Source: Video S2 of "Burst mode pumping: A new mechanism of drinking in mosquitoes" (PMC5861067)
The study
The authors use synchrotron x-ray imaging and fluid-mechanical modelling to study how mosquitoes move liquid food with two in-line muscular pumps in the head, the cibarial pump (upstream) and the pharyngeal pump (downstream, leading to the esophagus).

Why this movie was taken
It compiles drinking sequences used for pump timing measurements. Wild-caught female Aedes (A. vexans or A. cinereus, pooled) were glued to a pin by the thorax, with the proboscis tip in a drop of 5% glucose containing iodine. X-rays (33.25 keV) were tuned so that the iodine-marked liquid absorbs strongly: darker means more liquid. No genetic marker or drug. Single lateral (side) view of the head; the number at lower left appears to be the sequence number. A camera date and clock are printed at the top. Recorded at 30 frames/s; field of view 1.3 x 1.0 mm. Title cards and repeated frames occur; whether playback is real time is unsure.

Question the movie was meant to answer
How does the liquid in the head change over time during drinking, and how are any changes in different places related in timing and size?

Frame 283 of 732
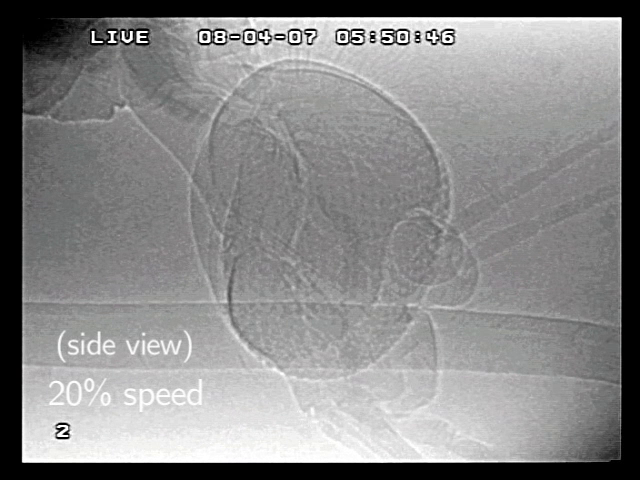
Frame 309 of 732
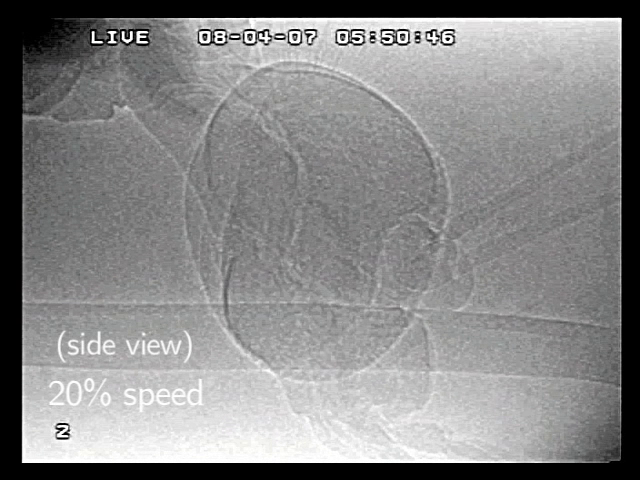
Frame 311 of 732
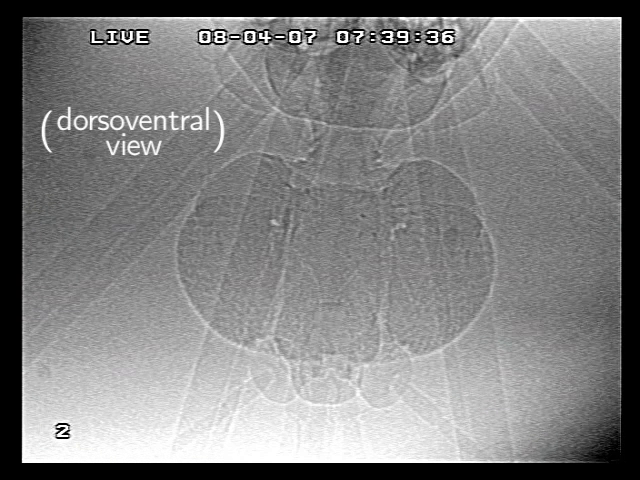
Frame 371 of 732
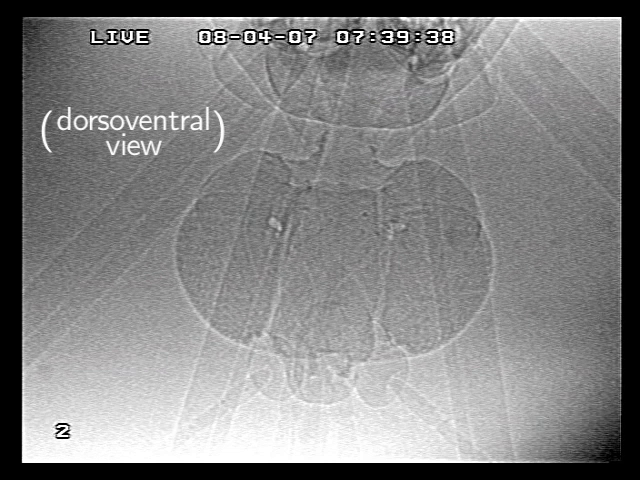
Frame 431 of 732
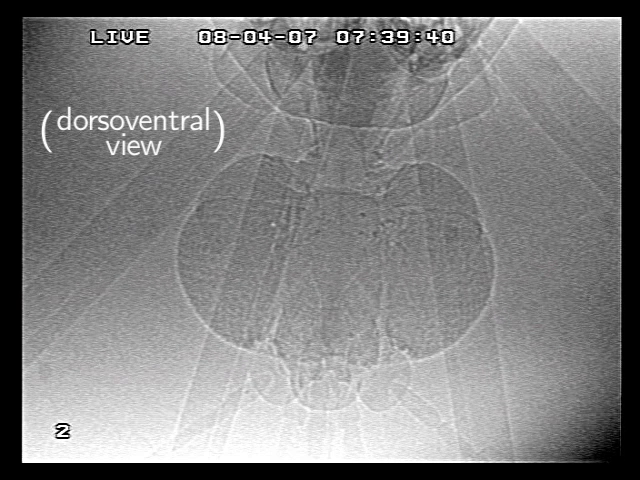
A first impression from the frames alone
Foregut pales before or during the large filling, then darkens at expulsion. Seen: the dark midline band present at 311 withdraws and pales by 371, before the pharynx is large, and returns after the pool collapses (391-404). In side view the neck also pales as the pharynx fills and then carries a dark column. Inference: the gut may clear space for the coming load, the outlet may close while contents move on, or gas may enter the line and look pale. Gas in the line could itself trigger a large clearing stroke. Paling in two separate recordings makes coincidence less likely, but head pitch could alter overlap in the neck.

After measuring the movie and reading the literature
Mosquito gullet sometimes empties before a big gulp
In one top-view x-ray clip, liquid at the front of a mosquito's gut cleared about half a second before a giant gulp, but only 9 of 20 other-view gulps showed any brightening beforehand, and brightening of similar size also occurred in one clip of ordinary drinking.

The test that would decide the meaning, matched burst and non-burst stretches at one threshold, full frame rate and per animal, was not run. What follows is one clear event plus rough counts.

A drinking mosquito normally takes many small strokes, but sometimes its pharyngeal pump makes one giant stroke, a burst. Does the gut behind the pump clear first?

In the dorsoventral clip it does. Iodine-marked liquid forms a dark midline band in the front of the thorax. Between frames 355 and 367 it brightens, reaching 17-20 grey levels above its dark state, while the pharynx is unchanged. The pharynx starts filling near 377, peaks near 383 and collapses by 387, when the foregut darkens past its earlier level. Eye, background and lateral boxes lack this step, image shift is about 1-1.6 px, and the difference image is a single midline patch. The lead is about half a second, not a slow fade from 311.

The side view is weak: its neck box already oscillates, the pale plateau barely exceeds earlier peaks, and the head shifts.

In the burst compilation, 9 of 20 events brighten by at least 5 levels before collapse on either measure, 3 of 20 on both, and 6 of 20 by at least 10. Eleven do not, and two of these darken. Coverage is short, animals repeat, bubbles intrude, and the 0.5-s lead itself was not testable.

One continuous clip, probably the side-view mosquito, brightens by 10-23 levels within half a second in about four or five episodes over 9.5 s without a large pharyngeal fill. Two other usable continuous clips show no clear rise of that size. So large burst-free clearing is seen in 1 of 3 clips, and different thresholds prevent a rate comparison.

Gas is unlikely in the dorsoventral event: bubbles here have bright rims and none is seen in the clearing band. Small ones could escape detection.

Seen: absorber leaves the foregut, then returns at expulsion. Untested: where it goes and why. I infer onward transfer during a lull (about 60%). The source model has zero esophageal flow during filling and a pulse afterwards, fitting the second half but not the early clearing. The paper measures only the two pumps; Fig. 2 and the supplementary page images were not viewed. Peristaltic movement in the crop is known. What remains new is this one timed clearing. A link between foregut emptying and bursts is not excluded (about 12%).

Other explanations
1. Anticipatory clearing, or a burst released once the foregut is empty: about 0.12. For: the one dorsoventral lead and 9 of 20 pre-burst rises; most continuous clips lack large fast rises. Against: 11 of 20 lack it, only 3 of 20 rise on both measures, sequences 14 and 20 rise on one measure only, several events seem to be from the same animals, and one continuous clip shows similar paling.
2. Gas entering and triggering a burst: about 0.06 for the dorsoventral clip. For: the paper ties air to bursts in six sequences. Against: bubbles show sharp bright rings and none is seen in the clearing band. A small bubble is not excluded.
3. Head or neck movement: about 0.04 dorsoventral; about 0.4 as a contributor in side view. For: side-view shift and correlations. Against, dorsoventral: shift about 1-1.6 px and flat control boxes.
4. Suction of foregut liquid back into the pharynx: about 0.05. Against: the foregut cleared before the pharynx darkened. The model assumes, but does not test, no backflow.
5. Exposure or display change: about 0.01; background and eyes are flat.
The rest is unresolved.

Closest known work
Nearest: PMC5861067 (opened; source). Same recordings, burst expulsion to the gut, and air tied to some bursts. Left as new: the measured foregut clearing before filling in 1 dorsoventral event, with 9 of 20 mixed support.
PMC4604556 (opened by keyword): x-ray imaging of the head pumps in Aedes togoi and Anopheles sinensis; the passages covered pumps and valves, not foregut clearing.
PMC13026383 (opened by keyword): crop review; sugar passes through the oesophagus to the crop, with peristaltic movements, pumps and sphincters (anatomy partly inferred from Glossina). It is the known process invoked here and gives no burst timing.
PMC11616994 (abstract only): mechanosensory control of cibarial filling and emptying in Drosophila; a different organ and question.
Searches found no report of foregut clearing before a large stroke; they covered titles and abstracts of open papers only.

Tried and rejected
Automatic pump detection often locked on to the foregut, and the pump time was still wrong in the real-time parts of sequences 1 and 27, so event timing in a check used the foregut collapse. Foregut boxes were placed by hand from difference maps around the burst, which selects for darkening at expulsion; darkening in 20 of 20 is therefore not independent evidence. Boxes may include bubbles in sequences 16, 18-22 and 30. Slow replays cover only 0.09-0.42 s before collapse; real-time parts were sampled every 7 frames with 1-8 early points, so a 0.5-s lead could be missed. The 5-level threshold was chosen after seeing the traces. The box in the dorsoventral continuous clip was not clearly on foregut and was not used as a control. Side-view paling was rejected as independent confirmation. No significance test or matched burst/non-burst comparison was made.

